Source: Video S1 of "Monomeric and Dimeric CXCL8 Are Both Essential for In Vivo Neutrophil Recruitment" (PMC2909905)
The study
CXCL8 (interleukin-8) can exist as single molecules or as pairs. The authors compare wild-type human CXCL8 with a 'trapped' monomer that cannot pair (L25NMe) and a 'trapped' dimer that cannot separate (R26C), in mouse lung and in a microfluidic chamber.

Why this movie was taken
It is part of the chamber assay of cell movement, here with the trapped monomer. The cells are human promyelocytic HL-60 cells stably expressing the receptor CXCR2, differentiated with DMSO into neutrophil-like cells. The chemokine gradient is delivered by constant flow over a fibronectin-coated surface; the gradient runs along the Y axis. Single grey-scale transmitted-light panel, no fluorescent marker. An orange arrow is drawn at the left; its meaning is not stated for the movie (in the related figure an arrow marks flow direction). The concentration range used is not given. The methods state one image every 20 s for 30 min, but the file has 60 frames, so the exact interval and duration are uncertain. No clock or scale bar.

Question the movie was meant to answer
Do the cells move in a gradient of CXCL8 monomer, and if so, in which direction and how?

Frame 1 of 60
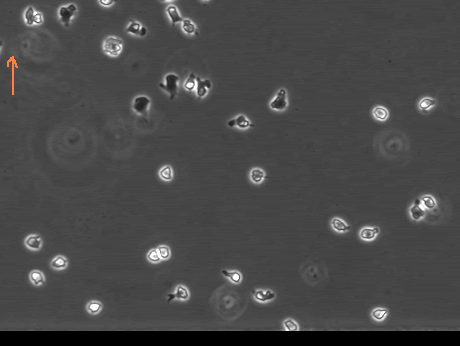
These are neutrophil-like HL-60 cells on fibronectin, about to show whether CXCL8 locked as a monomer can steer them. Each cell carries CXCR2, a Gi-coupled receptor. In neutrophils generally, receptor occupancy that is higher on one side favours PI3K and Rac signalling there, so branched actin pushes out a front, while RhoA and myosin II contract the rear. Integrins grip the fibronectin and turn this polarity into crawling. Since L25NMe cannot pair, directed movement would show that pairing is not required to guide these cells; flow-driven drift would have to be excluded.

At the start the population is mixed. Many cells are compact and phase-bright, so probably thick and weakly spread, including the touching pair and the triangular cell in the close-up. Others have already put out thin, phase-dark extensions: two cells near that pair each have a narrow process, one of them forked. Several cells toward the end the arrow points to look darker and broader, probably flatter and better attached. The processes point in different directions, so no common orientation is evident, and a still cannot tell a leading protrusion from a trailing tail. The blurred ringed objects are out of focus, perhaps cells or debris off the surface. Neither migration nor the uphill direction can be read yet.

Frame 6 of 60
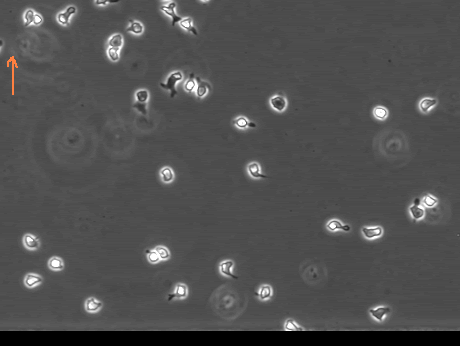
The cells have begun to crawl, though not yet as a directed population. In the close-up, the cell with one narrow process widens its tip and moves its body into it, while the old body narrows to a tail. That process was therefore a front, presumably built by Rac-driven actin and followed by rear contraction. Two neighbours do the reverse, their bodies moving away from a tail or dark knob whose tip stays put, probably through integrins not yet released from fibronectin. One dark cell nearer the arrow advances along its direction, leaving a flattened rear.

Dark and bright states interchange, so my earlier reading of the dark cells as a better-attached group was too fixed. One large cell, covering nearly twice the area of its single neighbours, resolves into two lobes: perhaps a late division, perhaps overlapping cells separating.

Many cells barely move, arguing against bulk drift. An object carried past in suspension is smeared across the arrow, so the stream probably runs across the gradient axis, as is typical of flow-based gradient chambers (PMC3444504). Several tails point the same way, obliquely across that axis, so flow may be influencing them. Monomer-guided chemotaxis is not yet established.

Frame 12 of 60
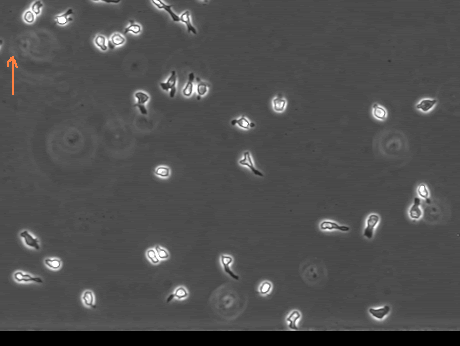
A bias is emerging: more cells polarise and advance roughly along the arrow, often veering left, with tails trailing behind. The compact cell beside the long-tailed one on the right rounds up, throws out several short lobes, then elongates along the arrow, as if competing protrusions were resolved into one front. Its neighbour advances leftward, stretching a tail whose end hardly moves; another tailed cell widens and forks its front. Slow rear detachment from fibronectin probably limits such cells, with RhoA–myosin contraction pulling on adhesions not yet released. So far the best arrowward gains are under one cell width.

Responses remain uneven: one close-up cell holds knobs at opposite ends and barely travels, and the dark triangular cell stays put. This again argues against bulk drift.

The large two-lobed body finishes pinching apart into two motile cells. One round outline enclosed it at the start, which fits a late division, but an overlapping pair would separate the same way, so its origin stays open. CXCL8-monomer guidance is plausible. Flow across the gradient could bias crawling sideways but would not readily explain the arrowward part; uphill is still unknown.

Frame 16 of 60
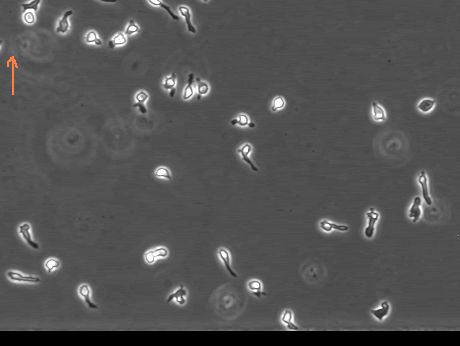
More cells now hold one front and one rear, and the shared heading is firmer: fronts lie toward the arrow and somewhat left, tails behind and to the right. In the close-up, the forked cell drops its side lobe and advances through one front, and its tail tip follows a short way, so rear adhesions are releasing. It probably keeps one protrusion by competition for Rac-driven actin. The compact cell near the chamber edge breaks symmetry, moving mostly leftward and leaving a dark rear knob. On the right, one cell stretches along the arrow from a nearly fixed tail.

Not all cells comply. The cell tailed the other way splits its body into lobes without travelling, the two-knobbed cell stays anchored, and the touching pair remains together.

Another suspended object sweeps past smeared across the arrow, strengthening the view that flow crosses the gradient. Flow might then add the leftward component and CXCL8 monomer the arrowward one; uphill is still unconfirmed.

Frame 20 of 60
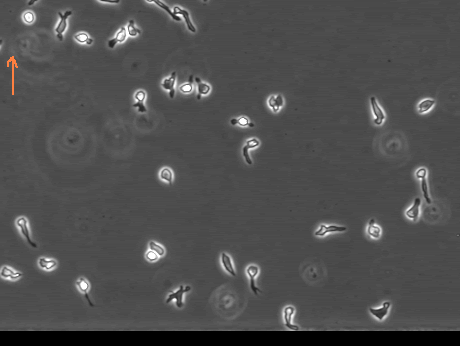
The cells keep crawling with an arrowward bias, but each front stays labile, so steering looks like repeated correction rather than a fixed compass. The cell nearest the chamber edge in the close-up now advances mainly along the arrow, drawing its body away from a branched rear that hardly moves. Further left, a long cell lying across the arrow pulls in its rear and shortens as it moves leftward, so its tail has let go, probably through RhoA–myosin contraction and integrin release.

Others lose ground. The formerly forked cell swings its front sharply right while its tail shortens and slides left. The cell stretched along the arrow contracts its forward tip and bulges sideways, and another stalls as a flat spindle. Local Rac-driven protrusions are probably still competing, as expected if the CXCL8-monomer signal differs only slightly across a cell.

The rightward turn weakens my guess that flow imposes the leftward component. Chemotaxis remains plausible, with uphill still unconfirmed.

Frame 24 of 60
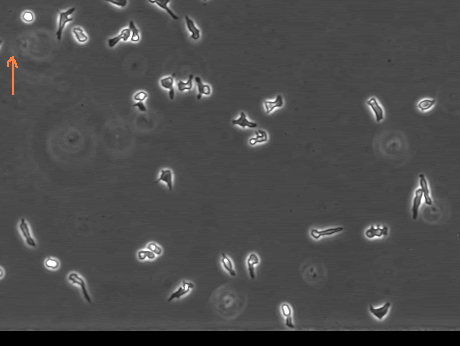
The cells are mostly rebuilding their polarity, and the arrowward gain is small and confined to a few. Rear release drives the clearest advances: one cell near the chamber edge draws in its forked tail as its front moves along the arrow, while the cell beside the two-knobbed one pulls in its whole tail, ends up further arrowward and right, then breaks into short lobes. RhoA–myosin contraction and integrin release probably set this stepwise pace. The branched cell near the edge resolves into one axis, rear down-left and front toward the arrow and right.

Others lose or redirect polarity. In the close-up, the leftward cell merges its fork into one rounded head but barely travels, its neighbour swaps one knob for several lobes across the arrow, and a cell further right lengthens both ways. The two-knobbed cell flattens and adds a third extension.

Such varied headings argue against passive drift, but guidance by CXCL8 monomer still needs sustained displacement, and uphill is unconfirmed.

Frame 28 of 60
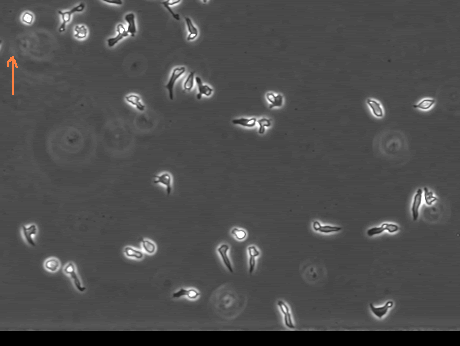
The crawling cells make real arrowward gains again. The long-tailed cell on the far left carries both front and tail tip forward and leftward, so protrusion and rear release are keeping pace. One of the two tailed cells near the middle of the chamber also advances along the arrow, its front broadening. The touching pair, long static, polarises and moves mostly leftward, so those cells were competent but slow to break symmetry.

Others only stretch: one in the clustered trio and one beside the chamber edge push fronts arrowward from fixed rears. The three-armed cell loses its arrowward arm and becomes a spindle across the arrow, and one of the right-hand pair retracts its forward tip, consistent with noisy reading of a shallow CXCL8-monomer signal.

A round cell appears between consecutive frames, probably delivered by flow. That abrupt arrival contrasts with the slow, tethered advance of attached cells, supporting active crawling. The anchored triangular cell still argues against drift; uphill remains unconfirmed.

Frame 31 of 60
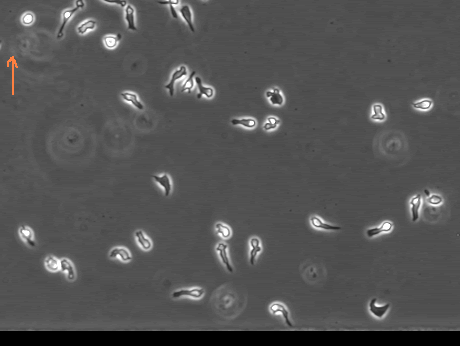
The cells are mainly releasing rears and choosing new fronts, so net arrowward progress is modest. The touching pair separates: one cell crawls left and curves, while its partner extends a small arrowward process, widens it and follows it. One of the two tailed cells nearby carries body and tail along the arrow, and their compact neighbour glides steadily left before pushing out short lobes.

On the far left, the long-tailed cell snaps in its tail while its front barely moves and meets a round cell. That corrects my view that its protrusion and rear release keep pace: they alternate, probably as RhoA–myosin tension builds until integrins let go.

Several cells do not comply. Near the arrow, one of two adjoining cells backs away left and slightly against it, then rounds up; the three-armed cell in the close-up flattens in place. These divergent paths favour active crawling over bulk drift, but the repeated leftward moves keep a flow contribution open, and CXCL8-monomer guidance remains unproven.

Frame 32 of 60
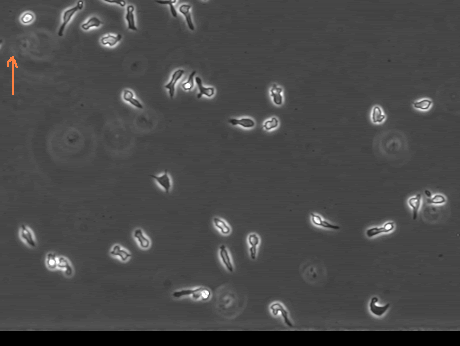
The cells mostly remodel their shape over this single step, showing that protrusions turn over faster than the cells travel. In the close-up, the compact cell that had pushed out short lobes merges them into one elongated body pointing arrowward and left, so competing Rac-driven protrusions have probably resolved again. The right-hand tailed cell makes the clearest gain: it loses its side bulge and carries front and tail tip arrowward together, implying that rear adhesions release as the front extends. Its left-hand neighbour barely travels; its head narrows and its waist fills out.

The flat, pointed cell grows a fine arrowward spike while another process shortens, so it is actively probing although it stays put. Near the chamber edge, the leftward-pointing cell acquires a bright, round bulge behind a nearly fixed tip. This could be rear contraction or blebbing, or a second cell landing on it.

One arrowward step fits CXCL8-monomer guidance but does not establish it; uphill remains unconfirmed.

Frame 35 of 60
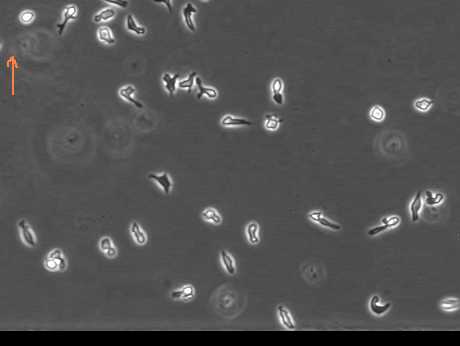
Several cells in the close-up now travel as whole bodies. The left-hand member of the separated pair and the compact cell above the spindle each push out a dark, broad process, presumably actin-rich, then move body and rear into it, heading arrowward and left. The right-hand tailed cell pulls in its tail and ends up nearly straight arrowward, consistent with RhoA–myosin-driven rear release catching up with the front. On the far left, the formerly long-tailed cell crawls round the arrowward side of the round cell it had met. Another tailed cell shifts its body left into its former tip.

Near the chamber edge, the leftward-pointing cell shortens toward its fixed tip, carrying the bright bulge with it. Its footprint has not grown as it would if a second cell had settled there, so contraction or blebbing is likelier.

Others stall or lose ground: the pointed spindle slips slightly back, the hooked edge cell retracts its front, a cell at far right rounds up, and the triangular cell stays anchored. A striped cell appears abruptly near the edge, smeared across the arrow and so probably flow-borne. Advance beside retreat favours crawling; flow across the gradient hardly accounts for its arrowward part, but uphill is unconfirmed.

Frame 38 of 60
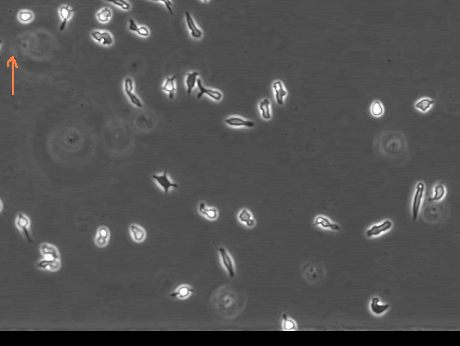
The cells are advancing in cycles of protrusion, rounding and rear recovery, with the clearest gains arrowward and slightly left. The multi-lobed cell at mid-chamber commits to one dark lobe, elongates through it and brings its whole body along. In the close-up, the cell at lower right rounds up, moves arrowward and trails a small knob, as expected if RhoA–myosin retraction follows a Rac-driven advance. The tailed cell at upper left instead stretches arrowward from an almost fixed tail.

Losses continue: two right-hand tailed cells pull their fronts back, and one long cell near the arrow's end travels steadily against it. The flat, pointed cell at mid-chamber sprouts spikes all round without moving, so it is active but unpolarised.

The striped cell vanishes within one frame, supporting flow transport. The edge cell's bulge merges into one smooth body about the size of a single round cell, so a second cell is unlikely. Opposing paths again disfavour drift; the bias fits CXCL8-monomer guidance, with uphill still unconfirmed.

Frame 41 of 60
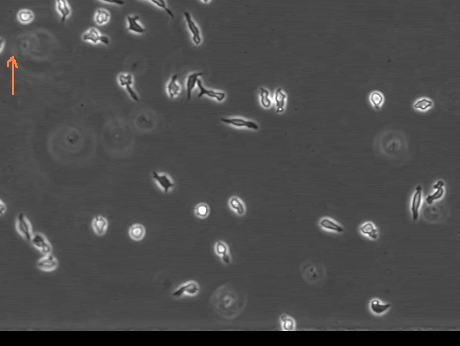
The cells make their clearest progress by rear retraction, again arrowward and slightly left. In the close-up, the cell at lower left moves its whole body that way while its small rear lobe is drawn along. The spindle just beyond it pulls in most of its rear, becoming a compact body with a trailing knob, probably as RhoA–myosin tension breaks integrin grip. On the far left, the upper of the two grouped cells crawls off its partner until it touches a neighbour's tail, so two cells were stacked or closely apposed.

Neighbours under nearly the same conditions diverge: of the close-up's upper pair, one advances and the other slips back until they lie side by side. The spindle below them stretches both ways without travelling, as if two fronts competed. Two others round up, and the long cell near the arrow's end still extends against it.

Another striped object passes within one frame, while attached cells stay put. Flow sweeping is thus unlikely; monomer guidance remains plausible, unproven.

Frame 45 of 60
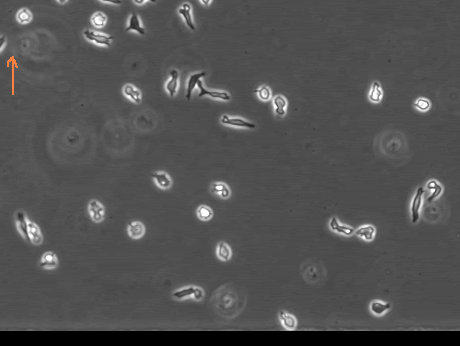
The clearest gains now come from compact cells that reshape rapidly while travelling arrowward and left. In the close-up, the cell at lower left passes through two-lobed and curved forms without trailing a tail, and a multi-lobed cell far left does the same. Their rears probably release readily, so slow detachment does not limit every cell, as my earlier notes implied.

Polarity can also reverse. The teardrop cell enlarges its tail tip and shifts its body into it, moving right until it meets a neighbour, perhaps because Rac activity rose at the former rear. The tailed cell at upper left collapses its front back toward its tail, and one of the close-up's upper pair rounds up slightly farther back.

Long cells near the arrow's end now draw away arrowward, so the opposing run was not sustained. Round neighbours stay put while another striped object flashes past, again disfavouring drift. Its smear lies across the arrow, so flow could push crawling cells sideways but hardly supplies the arrowward bias. That bias fits monomer guidance, although uphill is unconfirmed.

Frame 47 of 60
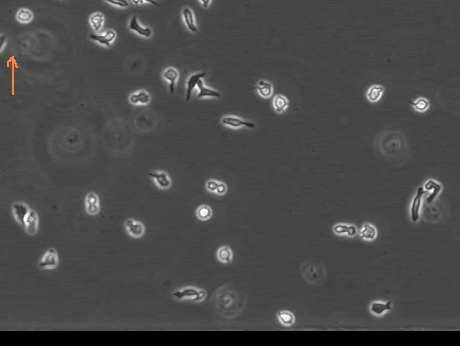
The cells are polarising again on a short timescale, with modest gains arrowward and left. In the close-up, the grouped pair at left advances together, the leading cell's narrow front spreading into a broad, ruffled one. The multi-lobed cell beside them becomes a dumbbell aligned with the arrow and moves that way. The cell near the branched one shifts its body into its thin front, leaving a narrow tail, as expected if Rac-driven protrusion is followed by RhoA–myosin squeezing. A round neighbour lower down buds lobes on its arrowward-left side but hardly travels, so symmetry breaking precedes displacement.

Other headings persist. The two-lobed cell at upper right throws a process rightward and its body follows, and two cells near the arrow's end also extend right. The branched cell pulls in its long right arm, while several others round up in place.

Rightward moves beside leftward ones argue against uniform flow steering. The bias remains compatible with CXCL8-monomer guidance, but uphill is still unconfirmed.

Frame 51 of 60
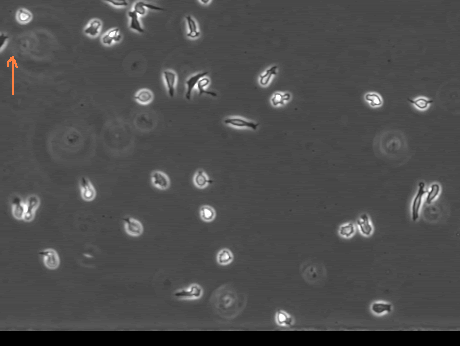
The cells make another round of arrowward gains, mostly as compact bodies that choose one front. The dumbbell at left narrows into a dark front and keeps travelling arrowward, and the lagging member of the grouped pair beside it draws level with its partner. In the close-up, the spiky cell at upper right resolves into a single arrowward, slightly rightward front and its body follows. The two-lobed cell below swings its axis toward the arrow, then rounds up to the left, trailing a small knob on the other side. Competing Rac-driven protrusions are probably being settled before RhoA–myosin contraction recovers the rear.

Others only remodel: the tailed cell flattens its round head into a wedge over a fixed tail, and the branched cell inflates one arm while staying anchored. The cell whose lobes I took as a prelude to displacement still barely travels, so symmetry breaking is not sufficient.

The arrowward bias persists despite differing sideways headings, fitting CXCL8-monomer guidance, but uphill remains unconfirmed.

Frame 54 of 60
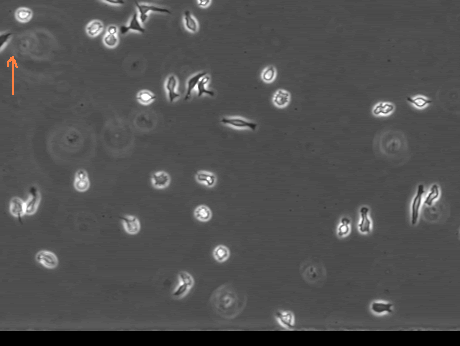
The cells continue to gain ground arrowward, and several show the order of the cycle: a thin front forms first, then the body flows into it. In the close-up, the cell at upper left merges its forked process into one dark lobe, fills it and becomes a two-lobed body farther arrowward and slightly left. The lower cell swings from leftward to arrowward, its body advancing as its long left process shortens, so an established axis can be redirected. Of the paired cells on the right, one lengthens arrowward and the other buds a knob that way.

My "trailing knob" at the close-up's upper right was not simply a tail: it widens and the body moves right into it, probably because Rac activity rose there. Farther right, another cell travels right and about equally far against the arrow, so not every run follows the bias.

The spindles hardly move, again disfavouring drift. Redirection toward the arrow fits noisy steering by CXCL8 monomer, but uphill remains unconfirmed.

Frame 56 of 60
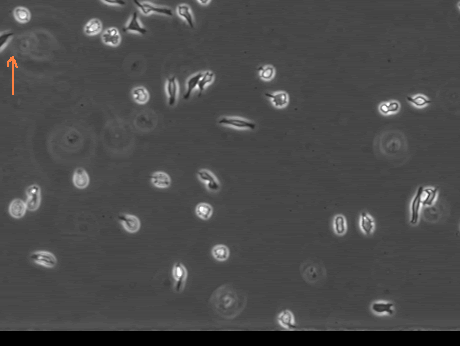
The cells are consolidating lobes into single axes, with modest arrowward and leftward gains. In the close-up, the bent cell at lower right moves its body arrowward and leaves its dark lobe narrowing behind, while the lower-left cell stretches and moves mostly left. The spiky cell merges its lobes and extends one thin leftward process without travelling; two cells beyond the close-up also extend that way. Rac activity is probably being concentrated at one site before RhoA–myosin moves the body.

Protrusions have unequal fates. Of the paired cells on the right, the one that had budded a knob fills it and advances arrowward and left, whereas the arrowward extension I reported in its partner collapses, so it was not sustained progress. Near the arrow's end, one cell advances with a new trailing tail.

The upper-right two-lobed cell still moves right beside a stationary spindle, again disfavouring drift. The recurrent leftward protrusions keep a flow contribution open; monomer guidance remains plausible, with uphill unconfirmed.

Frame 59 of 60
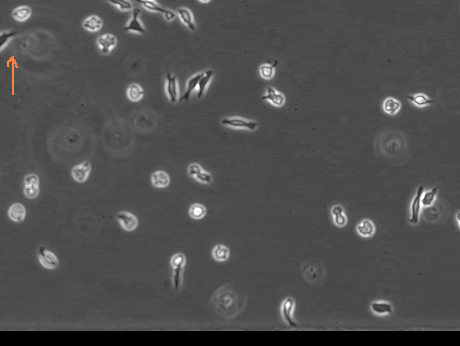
The cells are repeating the crawling cycle, with arrowward fronts leading several clear gains. The cell beside the chamber edge and the dumbbell-shaped one at the close-up's right each put out a dark arrowward process, then pour the body into it; the first leaves its tail tip in place. The close-up's upper cell forks its front, then fills it and moves arrowward and left. Rac-driven actin probably opens each front before RhoA–myosin squeezes the body forward. The tailed cell advances its body without its tail tip, so rear adhesion still holds it. At far left, one of the grouped cells leaves its partner, and the cell below swings its front from leftward to arrowward.

Not all comply: one cell near the arrow's end backs away, another rounds up, and the rightward run at upper right stops.

The still spindles and the flat cell near the edge again argue against bulk drift. With flow running across the gradient, the arrowward bias is better explained by CXCL8-monomer guidance than by flow, but the uphill direction is unstated and there is no no-gradient control.

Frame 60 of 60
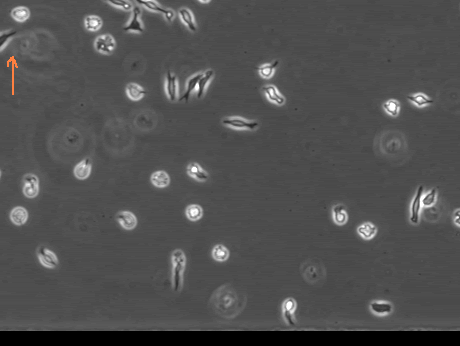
The cells end the movie still cycling between protrusion and contraction, with little net travel in this last step. Beyond the close-up at left, one cell resolves its lobes into a single dark process and shifts its body arrowward and slightly right. The forked cell at the close-up's upper right merges its lobes into one axis, as expected if Rac activity settles on one front. The tailed cell pushes its head arrowward from a fixed tail. By contrast, the edge cell that had just advanced rounds its front, probably through RhoA–myosin contraction, and one round cell at far left slips a little rightward and against the arrow. The spindles stay anchored, as does the flat cell near the edge; the once-pointed mid-chamber cell is round, and has hardly travelled.

Over the whole movie, crawling is active and very uneven. Of 27 cells followed, 12 end clearly arrowward, four of them by roughly four to six cell widths, and none ends comparably far the other way; most of the rest stay near their starting places. More drift left than right. This fits guidance by CXCL8 locked as a monomer, so pairing is probably not required. Flow across the gradient may add the sideways part. Without the uphill direction or a no-gradient control, chemotaxis is not proven.

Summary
The interval is uncertain: 60 frames cover about 20 min at 20 s each, or 30 min if they fill the stated run. CXCL8 presumably acts through CXCR2 and Gi to favour Rac-driven actin at one side, while RhoA–myosin contracts the rear and integrins grip fibronectin. No molecule was imaged, so the movie shows only the crawling.

At frame 1 most cells were compact, with no shared heading. By frame 24 (about 8–12 min) many had elongated into a front and tail; median cell length rose by about a fifth by frames 24–35 and had mostly fallen back by frame 60. Four cells travelled far, roughly four to six cell widths arrowward: three from near the arrow's base and one from mid-chamber. They made about half of that between frames 35 and 51 (about 11–25 min) by repeated protrusion, rounding and rear release. Several other cells gained one to two widths or less, and most of the rest, including the spindles and the right-hand group, changed shape with little net travel. Two cells I called triangular at different times both stayed put: the mid-chamber one spread, grew spikes and rounded by about frame 53, and the one near the edge ended as a flat bar.

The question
The movie answers partly. Cells exposed to the monomer do move, by active crawling: shape cycles, fixed tails and different headings occur beside stationary neighbours, so bulk drift is excluded. Of 27 cells followed throughout, 12 ended clearly arrowward and none comparably far the other way; nine ended to the left and two to the right. Suspended objects pass as smears lying across the arrow, parallel to the chamber wall, so flow runs across the gradient, as is usual in flow-based generators (PMC3444504). Flow may contribute the leftward component, but it is a poor explanation for the arrowward one. That makes chemotaxis to monomer the likeliest reading, and pairing is probably not required. The uphill direction and the arrow's meaning are not given, and there is no uniform-monomer or no-gradient control, so this is not proven. The companion dimer movie shows the same cross-flow, and six of its seven attached cells also advance arrowward; one movie each, with few cells and unknown doses, cannot rank the two forms.

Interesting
A few cells account for most of the travel. Neighbours at the same level differ: one mid-chamber cell passed through the level of the near-stationary trio and spindle (frames 24–56), and right-hand cells level with the long-distance travellers hardly moved (frames 1–60). Position along the gradient therefore does not explain the pattern alone; adhesion, differentiation or CXCR2 level might vary between cells. I am confident of the pattern, unsure of the cause. Track cells with labelled CXCR2 and a maturation marker, map the gradient with dye, reverse it and vary fibronectin.

Compact cells often travel well while spindles and many long-tailed cells stall (frames 35–60), although one of the farthest travellers carried a long tail early on (frames 16–28). Rear release may limit movement in some cells; moderate confidence, because shape could be a consequence of stalling. Test with integrin-blocking antibody or ROCK inhibition, imaging adhesions and myosin.

The population elongates, then rounds (frames 24, 35, 60). Receptor internalisation, changing ligand or light damage could explain this. I am moderately sure of the trend, with low confidence in any cause. Score shape over time with dimmer light, stable measured gradients, uniform-monomer controls and labelled CXCR2.

